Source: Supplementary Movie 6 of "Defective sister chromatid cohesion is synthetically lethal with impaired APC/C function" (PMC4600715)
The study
The authors use siRNA to lower ESCO2 (needed for sister chromatid cohesion), APC3 (a subunit of the APC/C, the ubiquitin ligase that drives exit from mitosis), or both, in cultured human cells, and follow how the cells go through mitosis.

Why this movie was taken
It is one of the example movies from live imaging of human retinal pigment epithelial (RPE1) cells expressing GFP-H2B, started two days after siRNA transfection. This file is the transmitted-light (DIC) view, a single grey panel with no fluorescent marker; the matching H2B-GFP view is a separate movie. The caption does not name the siRNA; the matching example in the paper's figure received ESCO2 plus APC3 siRNA, so that is likely but not certain here. Cells were imaged every 3 min for 48 h in the experiment. The printed clock, 00:00 to 10:58 in the usable frames, is probably hours:minutes. No scale bar is visible in the frames supplied.

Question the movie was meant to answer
How does a cell under these conditions proceed through mitosis, how long does it take, and what becomes of it?

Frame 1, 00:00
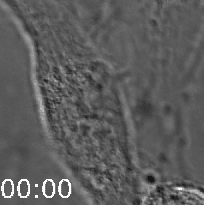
The cell filling this view is a human RPE1 epithelial cell, still flat and well attached, so it has not begun mitotic rounding. It lies stretched out as a long, thin sheet, its cytoplasm packed with granules and organelles. A smoother region in mid-cell containing darker bodies is probably the nucleus with its nucleoli, which would suggest interphase or very early prophase, but without the H2B signal I cannot judge chromatin condensation.

Normally, such a cell enters mitosis when cyclin B-CDK1 becomes active: it loosens its adhesions, rounds up and builds a spindle. Cohesin holds sister chromatids together, helped by ESCO2, which acetylates cohesin during S phase, so that spindle pull creates tension. Once every kinetochore is attached, the checkpoint releases the APC/C, which marks securin and cyclin B for destruction; sisters separate and the cell divides, in RPE1 usually within about an hour of entry.

The experiment probes what happens when these controls weaken. If this cell received both siRNAs, as is likely, poor cohesion would meet a slow APC/C, and sisters might come apart before exit is possible, keeping the checkpoint active. Transmitted light can report rounding, its duration and the cell's fate, but not cohesion itself.

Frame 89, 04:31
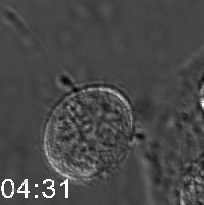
The cell has entered mitosis, lined up its chromosomes, lost that alignment and become arrested. It is already nearly spherical by 00:15, and the trailing arm left behind is drawn into the body by about 00:33. Rounding follows CDK1-driven loosening of adhesions, while cortical actomyosin and osmotic pressure hold the sphere; thin retraction fibres, one beaded with membrane, still tie it to its old attachment sites.

Transmitted light shows no chromosome plate in the granular interior, but the matching H2B-GFP view of this cell does: chromosomes are condensed by 00:09, form a compact plate from about 00:45, and from 02:03 to 02:15 scatter through the cell with no anaphase. In RPE1 and other human cells, such scattering comes with piecemeal loss of cohesion, which switches the checkpoint back on (PMC3149067). Weak cohesion probably does so here, and low APC/C may have prolonged metaphase enough to allow it.

From about 03:31 to 04:13 the cell was pear-shaped, with a knob joined by a strand toward a neighbour. That outlasts a typical bleb, so pull through an attachment is likelier; no furrow formed. At 04:31 it is still one rounded cell, over 4 h after rounding.

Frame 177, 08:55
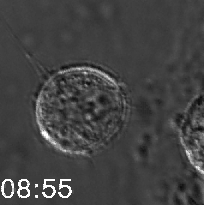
The cell is still held in mitosis: it has now been rounded for about 8 hours, with no furrow, daughters or respreading. That argues against both division and slippage, in which cyclin B slowly falls and an undivided cell flattens out. Cyclin B-CDK1 therefore probably remains high enough to hold the mitotic state.

The arrested cell is not static. It became oval, with a tapered end around 05:55, then was nearly spherical again by 07:31. Uneven cortical tension or pull from its retraction fibres could do this; a spindle stretching the cell is possible, but no cleavage followed. Its outline stays intact without the vigorous blebbing of apoptosis, so it still looks alive, and fibres still anchor it.

Long arrest can itself pull sisters apart, as shown in other human cells (cohesion fatigue), and separated sisters cannot sustain tension. Weak cohesion and a slow APC/C could thus reinforce each other, though neither is visible here.

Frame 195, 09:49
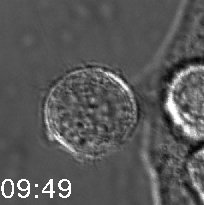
The cell remains arrested in mitosis, now rounded for about 9.5 hours, with no furrow and no flattening, so cyclin B-CDK1 is probably still too active for exit. The matching H2B-GFP view shows that its spindle is still working: from about 09:31 many scattered chromosomes gather again into a band, while others stay out toward both sides. Sisters that are still paired can probably line up, whereas chromatids that have lost their partners cannot.

The cell's anchorage has also changed. By 09:07 the prominent retraction fibre seems to have parted near the cell, leaving a beaded free end, and a small bleb sits on that side at 09:13. Only faint strands remain there. The cell then shifts slightly toward its neighbours and briefly tapers that way at 09:19, before rounding again. Losing one tether may have left the remaining attachments pulling unopposed, although stage drift or contact with the neighbour could contribute.

Meanwhile a flat neighbour has spread its margin up to the arrested cell, and rounded cells, also present earlier, come back into view beside it; their chromatin is out of focus here. The arrested cell's outline is intact, so there is no clear sign of death.

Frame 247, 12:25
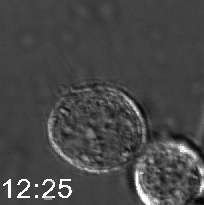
The cell is still arrested, now rounded for about 12 hours, with no furrow, daughters or respreading. Its partial realignment failed: in the matching H2B-GFP view the band of chromosomes persists to about 10:19, has dispersed by 10:31, and by 12:25 the still condensed chromosomes lie in separate clumps across the cell. Scattered, unpaired sisters would keep the checkpoint on; siRNA-weakened APC/C may add to this, and the two cannot be separated here.

Its surroundings changed too. The flat neighbour's margin withdrew between 10:43 and 11:31, while one of the rounded neighbours met the arrested cell by 11:07 and then slid around its side, staying in contact. That neighbour also holds condensed, clumped chromosomes, so it is in mitosis. The arrested cell shifted toward it before contact, then partly back, as expected of a weakly anchored sphere that can be pushed or pulled; which cell supplied the force is unclear.

By 12:25 it is mildly oval, and a small bleb or membrane remnant marks its far side, near a faint strand that is probably a remaining retraction fibre. Vesicle-like bodies in its cytoplasm could reflect stress, but its outline is intact, with no widespread blebbing or fragmentation, so it has not visibly begun to die.

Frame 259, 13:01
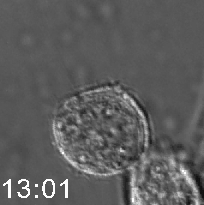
The arrested cell is still held in mitosis, now rounded for more than 12.5 hours, with no furrow, daughters or respreading, so cyclin B-CDK1 probably remains above the level needed for exit.

Its contact with the rounded neighbour has tightened. From 12:37 to 12:43 the arrested cell drew out toward the neighbour and the boundary between them blurred, then by 12:55 it was rounder again while still touching. Adhesion between the two surfaces, with the neighbour pulling as it moved, could explain this, although overlap of the cells would also blur the border; nothing here shows fusion.

The neighbour itself changes more: it goes from nearly spherical to elongated, and small bulges appear along its edge. This does not look like mitotic exit, because in the matching H2B-GFP view its chromosomes are still condensed clumps while they remain in view; deformation by contact or movement is more likely.

The arrested cell's small surface bleb is gone by 12:43, and its upper margin looks angular at 13:01, probably from uneven cortical tension. Its intact outline, without widespread blebbing, still gives no clear sign of death.

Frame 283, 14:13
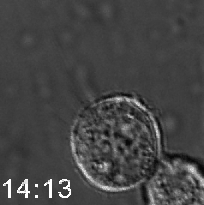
The arrested cell is still held in mitosis, now rounded for about 14 hours, with no furrow, daughters or respreading. Cyclin B-CDK1 therefore probably still exceeds the level needed for exit, and the matching H2B-GFP view shows its chromosomes still condensed, lying in uneven clumps.

The angular upper margin has relaxed into a smooth curve by about 14:01, which suggests that its cortex can still even out tension. The cell then moves toward its neighbour by 14:13, keeping contact as the neighbour itself shifts away. Faint strands, probably retraction fibres, trail from the opposite side. Cell-cell adhesion towing a weakly anchored sphere would explain this, although stage drift is not excluded.

The neighbour's small edge bulges have gone, leaving a smooth, thick border by 13:49 to 14:01, so they were passing deformations of its cortex; its chromatin is mostly blurred or out of view.

The arrested cell's interior looks coarser at 14:13, possibly from organelle rearrangement or a focus change. Its outline stays intact, so death has not visibly begun.

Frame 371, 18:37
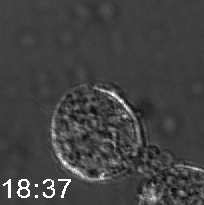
The cell is still arrested after nearly 18 hours of rounding, with no furrow, daughters or respreading, so cyclin B-CDK1 has probably not fallen far enough for exit. What is new is at its surface: by 17:55 a small cluster of blebs or vesicles sits where it faces the neighbour, and by 18:37 this has become several distinct round bodies.

These probably form where the cortex detaches from the membrane and internal pressure pushes it out. They could mark early death or local cortical weakening, but which cell made them is unclear, and membrane torn from the contact is another possibility. That contact had already narrowed from a broad junction to a thin bridge by 16:25-17:07 as the arrested cell moved away.

Its upper retraction fibres have also faded, leaving faint strands at most. The cell turns angular by 17:55, then oval, suggesting uneven cortical tension. Blebbing remains confined to one site and the main body is intact, so death is not established.

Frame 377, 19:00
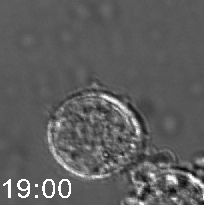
The neighbour, rather than the arrested cell, now looks as if it is starting to die. Its edge is still fairly smooth at 18:43, becomes irregular by 18:54, and by 19:00 carries many bulges, with a coarse, high-contrast interior. Blebbing this fast and widespread suggests apoptosis, in which caspases typically activate ROCK1, so that myosin contraction squeezes the membrane off the cortex. Vigorous blebbing at mitotic exit could look similar, but in the matching H2B-GFP view the neighbour's chromosomes are still condensed and clumped, with no anaphase, so it is probably dying in mitosis. Much of it is out of view. The round bodies at the contact therefore more likely came from the neighbour, which weakens my earlier hint of early death in the arrested cell.

The arrested cell, rounded for more than 18.5 hours, instead goes from oval to nearly spherical by 18:54, so its cortex still generates tension. It shows no furrow or respreading, consistent with persistent cyclin B-CDK1 activity. A tiny projection on its upper surface may be a small bleb or retraction-fibre remnant. Its interior looks finer-grained, from organelle movement or a focus change.

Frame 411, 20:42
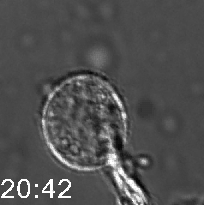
The arrested cell is still held in mitosis, now rounded for about 20.5 hours, while the neighbour beside it dies and leaves a remnant stuck to its surface. The neighbour is a cluster of coarse bulges by 19:18, and in the matching H2B-GFP view its chromatin has packed into a compact mass more than twice as bright as the arrested cell's from 19:06 to 19:36. Blebbing with such condensation, and no anaphase seen, indicates death in mitosis, probably by apoptosis.

The dead cell does not let go. A short strand joins it to the arrested cell at 19:36, the cluster flattens at 19:42, and ropy material stays attached to the arrested cell from 19:48 to 20:06. It is drawn into a thick, stiff strand by 20:12, whose tip overlaps the cell body by 20:24. This strand is therefore most simply the neighbour's stretched remnant; entry into the arrested cell is not shown.

The arrested cell becomes egg-shaped, has an angular upper corner at 20:24, then smooths by 20:42, probably as its tensed cortex yields to pulling and recovers. Only small surface projections appear, with no furrow, respreading or widespread blebbing, and its chromosomes remain condensed and scattered.

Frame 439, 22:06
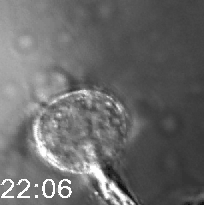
The arrested cell is still held in mitosis, now rounded for nearly 22 hours, with no furrow, daughters or respreading, so cyclin B-CDK1 activity has probably still not fallen far enough for exit. It relaxes from egg-shaped to nearly round by 21:00 and is slightly broadened by 21:48, showing that its cortex still holds the cell under tension.

The thick strand, probably the dead neighbour's remnant, stays overlapped with the cell and shifts with it as the cell moves slightly toward it. Such lasting contact suggests that the remnant adheres to the arrested cell. Small vesicles beside it are gone by 21:12.

At 22:06 round bodies adjoin the opposite margin. They could be blebs from the arrested cell, and so early death, but a blurred body had been drifting toward that margin since 20:42, and the uneven background suggests out-of-focus material nearby. The main cell body remains intact, so death is not established.

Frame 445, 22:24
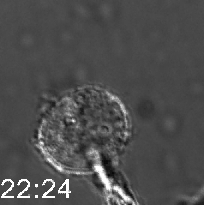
The arrested cell still holds its mitotic shape after about 21.5 hours of rounding, with no furrow, daughters or respreading, so cyclin B-CDK1 activity probably remains above the level needed for exit.

The large round bodies beside it vanished by 22:12, together with the uneven background, so they were more likely drifting out-of-focus material than blebs made by this cell. Smaller projections do remain on that margin. By 22:24 the edge there looks ragged and its sharp rim is partly lost, while the lower margin has become slightly angular. This could mean that the cortex is weakening locally and beginning to bleb, but adhering debris or a small focus change could look similar.

The interior also shifts from frame to frame, with a ring-like, probably vesicular body evident at 22:24; organelle movement or focus could explain it. The thick process stays in contact. Without widespread blebbing or shrinkage, death is not established.

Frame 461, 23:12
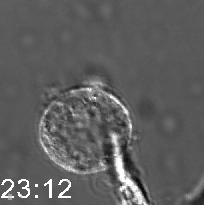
The arrested cell is still held in mitosis, now rounded for nearly 23 hours. It has no furrow, daughters or respreading, so cyclin B-CDK1 activity probably remains too high for exit.

Its cortex looks sound. The cell is broad and oval at 22:36, but by 23:12 it is rounder with a nearly continuous, sharp rim. This weakens my earlier suggestion that the ragged margin was the start of cortical failure; focus or adhering material explains it better. Small projections persist there, and a blurred body seen beside the upper margin in several frames could be an out-of-focus bleb or debris, but blebbing has not spread.

The thick strand, probably the dead neighbour's remnant, now overlaps the cell further in and closer to one side, while the cell itself hardly moves. It is therefore held only loosely, or can slide over or under the sphere, rather than being fixed at one point.

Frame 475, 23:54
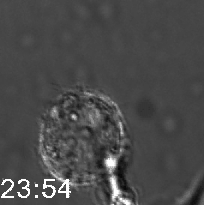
The arrested cell has now been rounded for more than 23.5 hours and still shows no furrow, daughters or clear respreading, so cyclin B-CDK1 probably remains too active for exit. Its surface and interior appear to change, though. The rim is sharp until 23:36, then thinner and broken by 23:54, when fine hair-like strands fringe the upper margin and bright, vesicle-like bodies stand out in a coarser cytoplasm. Early slippage is unlikely, because in the matching H2B-GFP view the chromosomes are still condensed and scattered. Early death with falling cortical tension is possible, but the strands could equally be old retraction fibres brought into view by a focus shift, and the whole field also darkens at 23:54. The cell becomes slightly taller than wide but has not shrunk or blebbed widely.

The thick strand, probably the dead neighbour's remnant, draws back from over the cell to near its margin, and its tip gathers into a compact knob by 23:54. A stiff remnant losing its grip on the sphere would behave this way.

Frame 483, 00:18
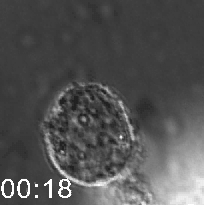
The arrested cell is still held in mitosis about 24 hours after rounding (the clock has passed 24 h and restarted). It shows no furrow, daughters or respreading, so cyclin B-CDK1 probably remains too active for exit. By 00:18 most of its rim is sharp again and the hair-like fringe is less evident, which weakens my suggestion that the cortex was losing tension. Ring-like vesicles persist in its cytoplasm, possibly a sign of stress.

The new event is at its contact with the dead neighbour's probable remnant. The stiff strand and its knob give way to softer, granular material, and a smooth, pale bulge appears there at 00:00 and is already a large dome by 00:06 to 00:12. Typical blebs expand within about a minute and carry cytoplasm; this empty-looking balloon, arising where the knob was, fits a dead fragment whose leaky membrane swells, as in secondary necrosis. The arrested cell remains a less likely source: its condensed chromosomes and outline do not change in step. By 00:18 out-of-focus haze covers the site, leaving the bulge's fate unclear; the arrested cell has not visibly shrunk or fragmented.

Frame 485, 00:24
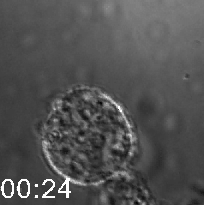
The arrested cell is still held in mitosis after about 24 hours, with no furrow, daughters or respreading, and most of its rim remains sharp, so neither exit nor death has visibly begun.

Clearing of the out-of-focus haze, probably drifting material, uncovers the contact site again. A pale, smooth, faint dome still lies beside the cell's margin, just above the granular remnant, so the bulge seen at 00:12 probably neither burst nor fully retracted. Typical blebs are pulled back within a minute or two as actin and myosin reassemble under the membrane. One lasting this long suggests that no working cortex is rebuilt beneath it, which is expected if it belongs to the dead neighbour's remnant.

A distinct border now separates the arrested cell from the remnant, which supports two bodies touching rather than fusing. The ring-like vesicles are less evident and the upper margin away from the remnant looks bumpier, but a small focus change could explain both.

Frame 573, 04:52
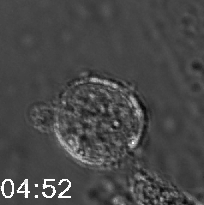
The cell is still arrested in mitosis, now rounded for over 28 hours, without a furrow, daughters or respreading, so cyclin B-CDK1 probably remains too active for exit. It is a broad, flattened oval from about 00:48 to 01:16 and nearly spherical by 01:52. The matching H2B-GFP view shows its condensed chromosomes spread along that long axis and collected toward both ends at 01:16, then regathered, so a lengthening spindle may have stretched the cell; no cleavage followed.

New is an outgrowth on the side away from the remnant. Small, lumpy bodies appear there by 02:40, form a short string by 03:28, and by 04:52 give way to a rounded, granular lobe. Typical blebs retract within minutes, so if this belongs to the cell, cytoplasm may be pushing through a lasting weak spot in its cortex. That could precede death, but attached debris is possible, and the main body has neither shrunk much nor fragmented.

The pale dome persists to about 00:36 and is not evident from 01:16. The granular remnant broadens and its contact narrows by 04:52. Very bright, compact chromatin comes into view near its base from 03:16, which supports its origin in the dead neighbour. Faint texture nearby suggests a flat cell spreading in.

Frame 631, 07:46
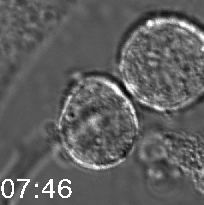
The cell is still arrested in mitosis, now rounded for about 31.5 hours, with no furrow, daughters or respreading, so cyclin B-CDK1 probably remains too active for exit.

The side lobe does not keep growing: it breaks into a lumpy string by 05:22, gathers into a compact body by 06:16, and leaves only faint round remnants by 07:46. This weakens my idea that cytoplasm was escaping through a lasting weak spot. Slow retraction, shedding or attached debris all remain possible.

The granular remnant of the dead neighbour has separated by 06:52, and pale round bodies now sit at its tip. Meanwhile a larger, smooth, rounded cell moves in and touches the arrested cell by 07:16. It shows no H2B-GFP signal in the matching view, so it lacks the reporter and its mitotic stage cannot be read. The arrested cell narrows and lengthens toward it, consistent with adhesion or crowding, while a flat cell's edge sweeps past the other side.

The arrested cell is now roughly 5-10% narrower across than on the first day, and its cytoplasm is coarser with ring-like vesicles by 06:52. Slow loss of volume is possible, though shape and focus also contribute; its rim is largely intact.

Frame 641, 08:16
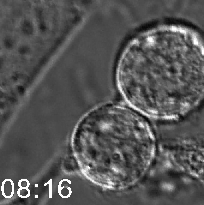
The cell is still arrested in mitosis, now rounded for about 32 hours, with no furrow, daughters or respreading, so cyclin B-CDK1 probably remains too active for exit. Its cortex can still restore shape: the cell is egg-shaped at 07:46 and 07:52, then nearly spherical from 08:04. It stays smaller in outline than on the first day and does not regain that size, and the ring-like vesicles and coarse cytoplasm persist. Some volume may have been lost, but the matching H2B-GFP view still shows separate, condensed chromosomes rather than the compact mass of a dying cell.

The arrested cell also slides around the larger rounded cell, and their surfaces press together more closely. Adhesion or crowding could do this: a flat cell's margin advances toward the pair over the same half hour, although it has not touched them. The arrested cell moves back against the tip of the granular remnant, where the large bleb-like body is lost by 08:04.

A small round body travels with the arrested cell on its other side, so it is probably attached, as a persistent bleb or adherent debris. The larger cell also stays rounded, with no furrow.

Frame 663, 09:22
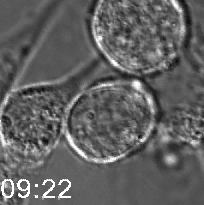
The cell is still arrested in mitosis, now rounded for about 32.5 hours, with no furrow, daughters or respreading, so cyclin B-CDK1 probably remains too active for exit. Its rim is strong and its interior looks less coarse, although one ring-like vesicle remains; this gives no support to approaching death, but focus may contribute.

A new neighbour now acts on it. A thin process already lies alongside the arrested cell by 08:28, and a thick, granular cell body comes in along it from 08:40, meeting the arrested cell by 09:10. As contact forms, the arrested cell tapers toward it, then becomes oval along that axis by 09:22, consistent with adhesion and pulling. The newcomer is rounded at 08:52 but has tense, concave edges by 09:22, suggesting a migrating or respreading cell. The small attached body is no longer distinct.

Contact with the larger rounded cell narrows as that cell moves off. Small lumps form on the larger cell's margin from 09:04, possibly local blebs, but it too stays undivided.

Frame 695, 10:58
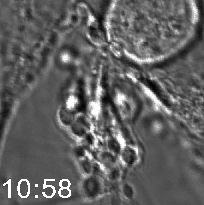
The arrested cell dies without dividing, about 34 hours after rounding. It is smooth and nearly spherical at 09:52; by 10:10 a few small blebs line its lower margin, by 10:22 to 10:28 blebs cover it, and by 10:34 they crowd around a shrunken core. Between 10:34 and 10:46 it collapses, and by 10:58 only vesicles and stiff strands remain.

This looks like apoptosis, in which caspase-cleaved ROCK1 drives actomyosin contraction, although no caspase marker confirms it. It is death in mitosis, not after slippage: in the matching H2B-GFP view the chromosomes are still condensed and scattered at 10:10, then clump from 10:16 into a compact mass half that area by 10:34. From 10:40 the signal is diffuse, suggesting that the dead cell ruptured. In other arrested cells, MCL1 is progressively degraded (PMC9984497) while cyclin B can stay high enough to block exit; that race probably ended here.

Nearby cells survive. The newcomer's body and a second, similar one joined to it by a thin bridge flatten by about 10:16, probably as daughters of a recent division, although that division was not seen. The larger rounded cell also stays intact, so general damage to the field is unlikely. What caused the arrest, lost cohesion, weak APC/C or both, remains untested.

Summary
An RPE1 cell normally rounds up as cyclin B-CDK1 rises, and leaves mitosis once attached kinetochores silence the checkpoint and APC/C triggers destruction of securin and cyclin B. ESCO2 helps cohesin hold sisters together, which supports the tension that stabilises attachment. Here the cell was flat at 00:00, nearly spherical by 00:15, and stayed a single rounded cell for about 34 h, with no lasting furrow, daughters or respreading. The matching H2B-GFP view of the same cell shows a compact chromosome plate from about 00:45 that scattered from 02:03 to 02:15. A partial band re-formed from about 09:31 to 10:19 and was lost again. The chromosomes stayed condensed, so cyclin B-CDK1 probably stayed above the exit threshold.

Its cortex kept recovering a round shape while retraction fibres weakened and neighbours pushed or pulled it. A rounded neighbour died beside it from about 18:54 and left a remnant stuck to it for hours. The arrested cell was slightly smaller in outline by the second morning. It was still smooth at 09:52, blebbed along one margin by 10:10 and all over by 10:28, and was a collapsed cluster by 10:58, about 35 h into the movie. This fits apoptosis in mitosis, though no caspase marker confirms it.

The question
For this one cell the DIC movie answers duration and fate: it enters (00:00 to 00:15), stays arrested for about 34 h (for example 13:01, 22:06 and 00:24 on the second day), and dies without dividing (10:10 to 10:58). In the paper's normal-anaphase DIC example the cell cleaves by 00:32. The H2B-GFP view supplies how it proceeds: alignment, scattering without anaphase, and death with no decondensation, so hidden slippage is unlikely.

Neither view shows sister cohesion, checkpoint activity or cyclin B level. In RPE1 and other cells held in metaphase, scattering comes with piecemeal loss of cohesion, which reactivates the checkpoint (PMC3149067), and APC/C inhibition can cause the same sequence (PMC3492190). These fit, but the siRNA is unconfirmed, so lost cohesion, weak APC/C or both could explain the arrest.

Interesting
1. Scattering came early, about 2 h after mitotic entry. RPE1 cells held in metaphase by a CENP-E inhibitor took about 6 h (PMC3149067). Weaker starting cohesion, as expected without ESCO2, could explain the difference. Confidence is moderate, since this is one cell and the treatments differ. Timing scattering after APC3 siRNA alone or with ESCO2 siRNA, with sister-chromatid spreads, would test it.

2. Neighbours fared differently. One rounded neighbour, with condensed, clumped chromosomes in view from at least 11:07, blebbed from about 18:54 and packed its chromatin into a bright mass, some 15 h before this cell died; it probably also died in mitosis. A larger rounded cell without the reporter stayed intact at 10:58, and a pair of cells without it flattened nearby. Knockdown or survival-protein levels may vary between cells. Tracking many cells, with staining for MCL1 and APC3, would test it.

3. Death was abrupt. About 34 h of arrest ended in under an hour, after a strong rim at 09:22, suggesting a threshold switch, although the slight earlier shrinkage may mean a slower decline as well. The timing is well supported, the mechanism inferred. MCL1 and caspase reporters, MCL1 overexpression or caspase inhibition could test it.

4. Slow bulges need not be signs of death in the arrested cell. The pale dome (visible from 00:00 to about 00:36) arose at the dead neighbour's remnant and probably belonged to it; the lumpy side body (02:40 to 07:46) could be debris or a poorly repaired cortex. Imaging membrane and actin in separately labelled cells would decide.

